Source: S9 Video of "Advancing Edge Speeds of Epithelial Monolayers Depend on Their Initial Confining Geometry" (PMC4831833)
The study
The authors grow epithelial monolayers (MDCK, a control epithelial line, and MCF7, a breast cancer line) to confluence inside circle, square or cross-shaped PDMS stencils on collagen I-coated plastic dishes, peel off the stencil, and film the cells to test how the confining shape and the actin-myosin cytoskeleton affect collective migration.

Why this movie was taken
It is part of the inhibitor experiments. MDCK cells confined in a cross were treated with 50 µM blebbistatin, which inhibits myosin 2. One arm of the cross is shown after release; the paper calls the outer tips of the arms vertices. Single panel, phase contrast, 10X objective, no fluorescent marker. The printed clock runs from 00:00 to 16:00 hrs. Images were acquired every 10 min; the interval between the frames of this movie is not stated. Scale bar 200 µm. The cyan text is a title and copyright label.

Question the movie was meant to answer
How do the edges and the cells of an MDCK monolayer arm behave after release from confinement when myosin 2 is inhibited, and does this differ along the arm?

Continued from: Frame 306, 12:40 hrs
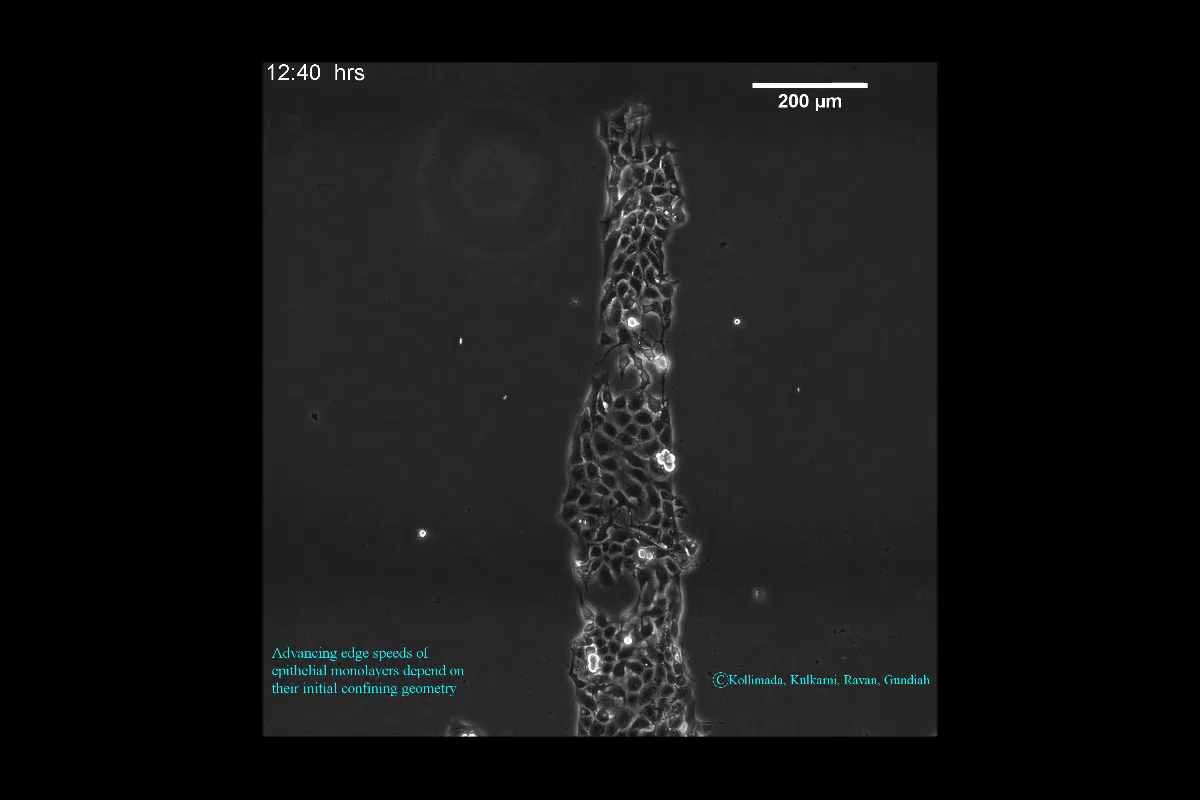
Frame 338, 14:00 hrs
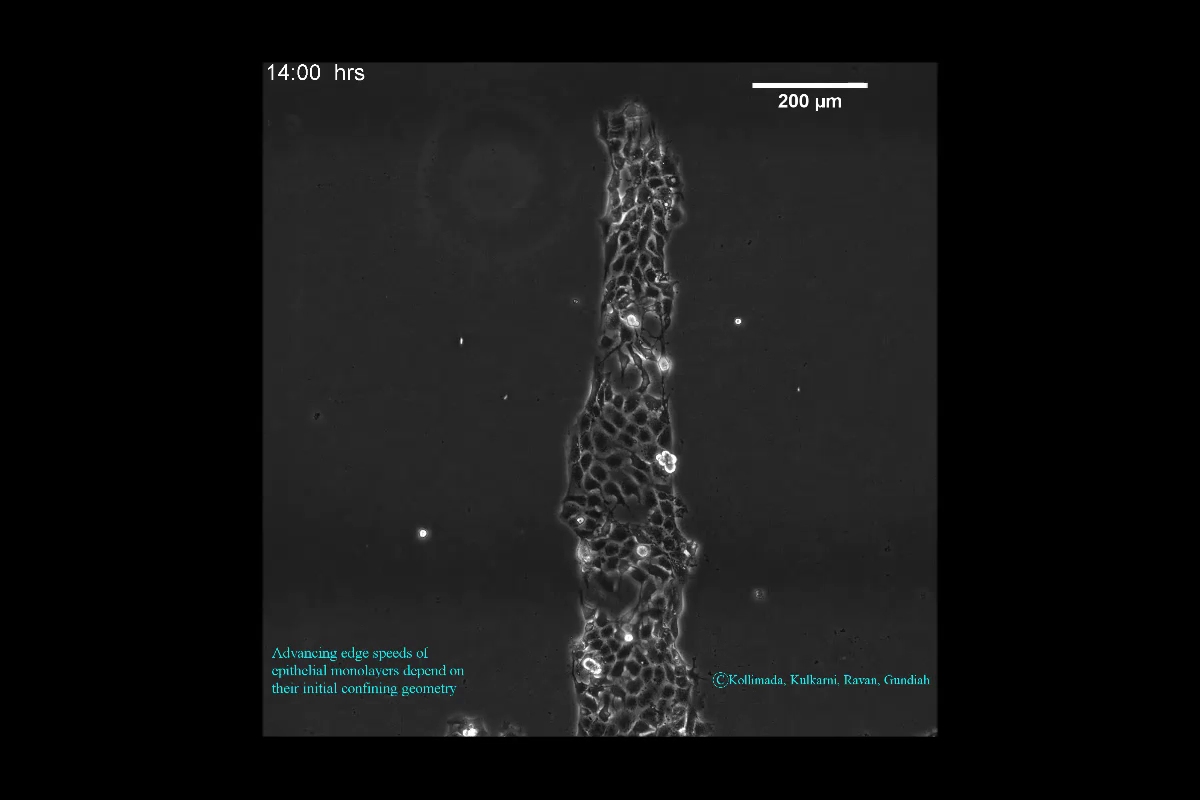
Crawling has now closed the cleft's open mouth: by 13:20 the lower-rim corner cell meets the upper sheet, making that flank continuous and turning the bay into an enclosed gap crossed by stretched cells. Cells can therefore still make new contacts with myosin 2 inhibited, though they have not filled the interior.

Above the hole, the paired round bodies become one by 13:20 and remain so at 14:00. Furrow regression is now the better reading, as expected when myosin 2 cannot drive the cytokinetic ring, although loss or flattening of one body is possible.

Just above that cell, the stretched, branched cells pull apart and withdraw processes. A smooth pale area reopens beside the one that formed mid-sheet earlier, probably a gap unless a thin lamella covers it, so this part of the sheet closes and parts repeatedly. Meanwhile upper-rim cells push about 15 µm into the lower hole. The vertex evens out its shoulder, widening the end from roughly 90 to 110 µm, but gains no ground forward; remodelling remains mostly internal.

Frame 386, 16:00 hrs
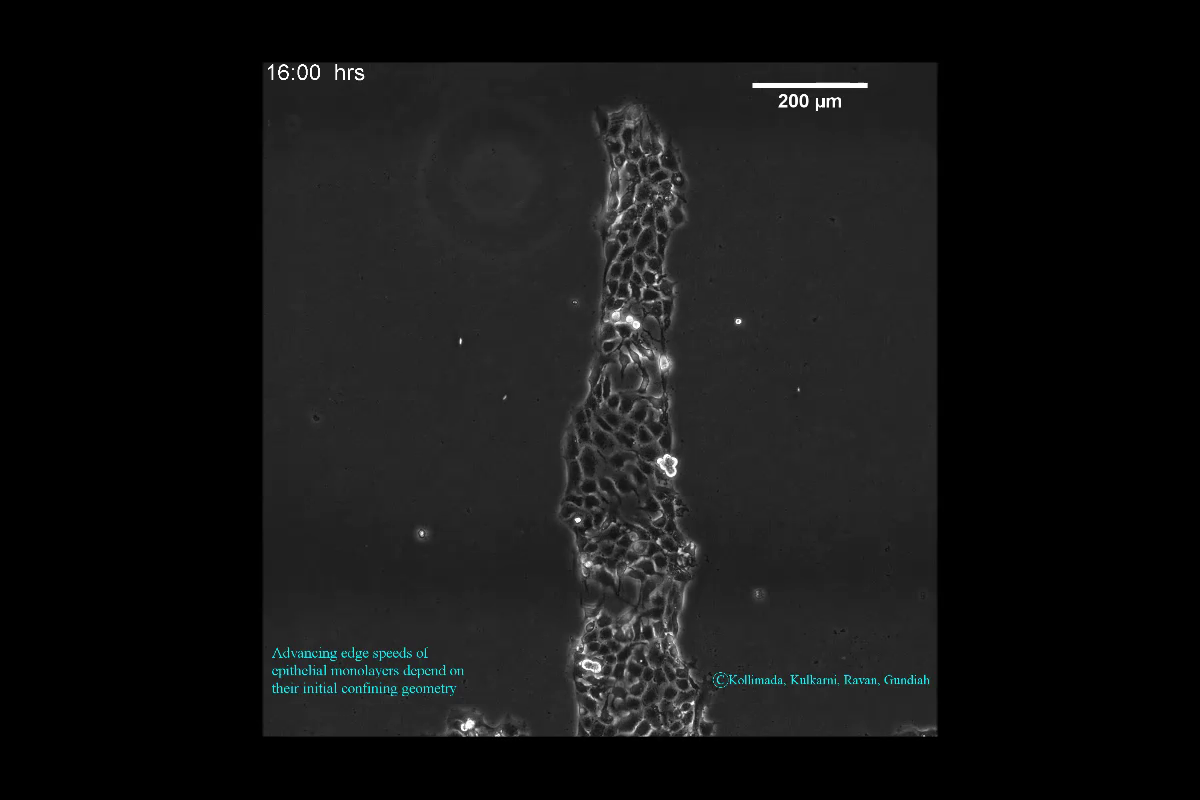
Over the last two hours the sheet goes on reworking its gaps from within, with little expansion. The cleft's closed flank stays continuous, so that new contact is holding, but tapered cells and thin tails still cross the unfilled interior. The mid-sheet gap widens until 14:40, then narrows slightly as upper-rim cells extend tails toward the far side, for little net change. More processes reach into the lower hole and divide it, and thin lamellae probably cover part of what remains. Crawling and contact formation therefore persist with myosin 2 inhibited, while tail retraction probably remains poor.

At the cleft's upper rim, one bright cell becomes two small, touching round bodies by 15:20, and a paler neighbour is round and bright by 16:00. The pair could be completed division or apoptotic fragmentation. The former paired cell above the hole flattens into a broad disc beside a smaller round body. This fits furrow regression, but the small body could be a daughter or fragment, and nuclei are unresolved.

The vertex stays broad and frayed and gains no ground, and the flanks move about 10 µm at most. Its early advantage was sideways fanning, not sustained forward migration.

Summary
An epithelial sheet expands when actin-driven protrusion at its edge is coupled to myosin 2 contraction, which retracts rears and passes force through cadherin junctions. In this arm, with myosin 2 inhibited, cells still protruded, crawled and made contacts, but little of this became outward advance. The cleft partly filled by 01:20, but the lower notch began to withdraw after 02:40 and both breaks had reopened by 05:20. They became a bay and a hole crossed by stretched, tailed cells (07:20–12:40), and a pale mid-sheet area opened (06:40–09:20), was covered, then opened again (13:20–16:00). The cleft's open mouth closed by 13:20 and stayed closed, though its interior remained unfilled at 16:00.

The vertex fanned sideways, mostly by 03:20, then stalled until its shoulder filled at 12:40–14:40; allowing for slight image drift, its front gained almost nothing in 16 hours. One flank just behind the vertex moved out about 60 µm, mostly between 01:20 and 12:40, and the same flank near the cross's centre about 50 µm by 16:00. Elsewhere flanks moved 0–40 µm. Poor tail retraction and weakened junctions probably explain this uneven behaviour; in other MDCK work, 50 µM blebbistatin ruptured many cell contacts (PMC13370384).

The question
Edges remain protrusive but advance slowly and locally, and gap-edge cells become elongated and tailed. Behaviour does differ along the arm: the vertex widens (00:00 versus 03:20) but does not move forward, whereas parts of the flanks advance, at most about 4 µm/h on average. Other flank stretches barely move, so this is not a uniform flank advantage.

The same paper's untreated MDCK arm (S7 Video) gives a comparison. There each flank advanced roughly 180 µm in 16 hours and the vertex about 80–90 µm, with the sheet staying largely continuous by eye. That vertex also fanned sideways early and lagged the flanks. Blebbistatin is therefore associated with much slower advance everywhere, but neither early fanning nor vertex lag needs myosin 2 inhibition. This remains one arm per condition, and the treated arm was already damaged at release, so how much of the gaps or slowness comes from the drug is not settled.

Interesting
1. The cleft's rim bridged before its interior filled (12:40–16:00). Cell contact may tolerate low contractility better than gap filling does. Bridging is clear; the mechanism is a guess. Image E-cadherin and actin, inhibit Rac or Arp2/3, and wash out blebbistatin.

2. Above the hole, a rounded cell became two bodies, then one, then flattened beside a smaller round body (12:00–16:00). Failed cytokinesis is plausible, with moderate confidence; blebbing or a small daughter remains possible. Nuclear and membrane markers would show whether binucleate cells form. Other cells rounded and re-spread without dividing, probably from unstable adhesion.

3. Cells entered the field beside the arm, near the cross's centre, from about 09:20–10:00, and more were present by 16:00, against the image drift. They may be margins of the neighbouring arms, advancing while this vertex stalled; confidence is low, since loose cells could also settle there. Film the whole cross, treated and untreated, and compare edge speeds at vertices, flanks and inner corners.

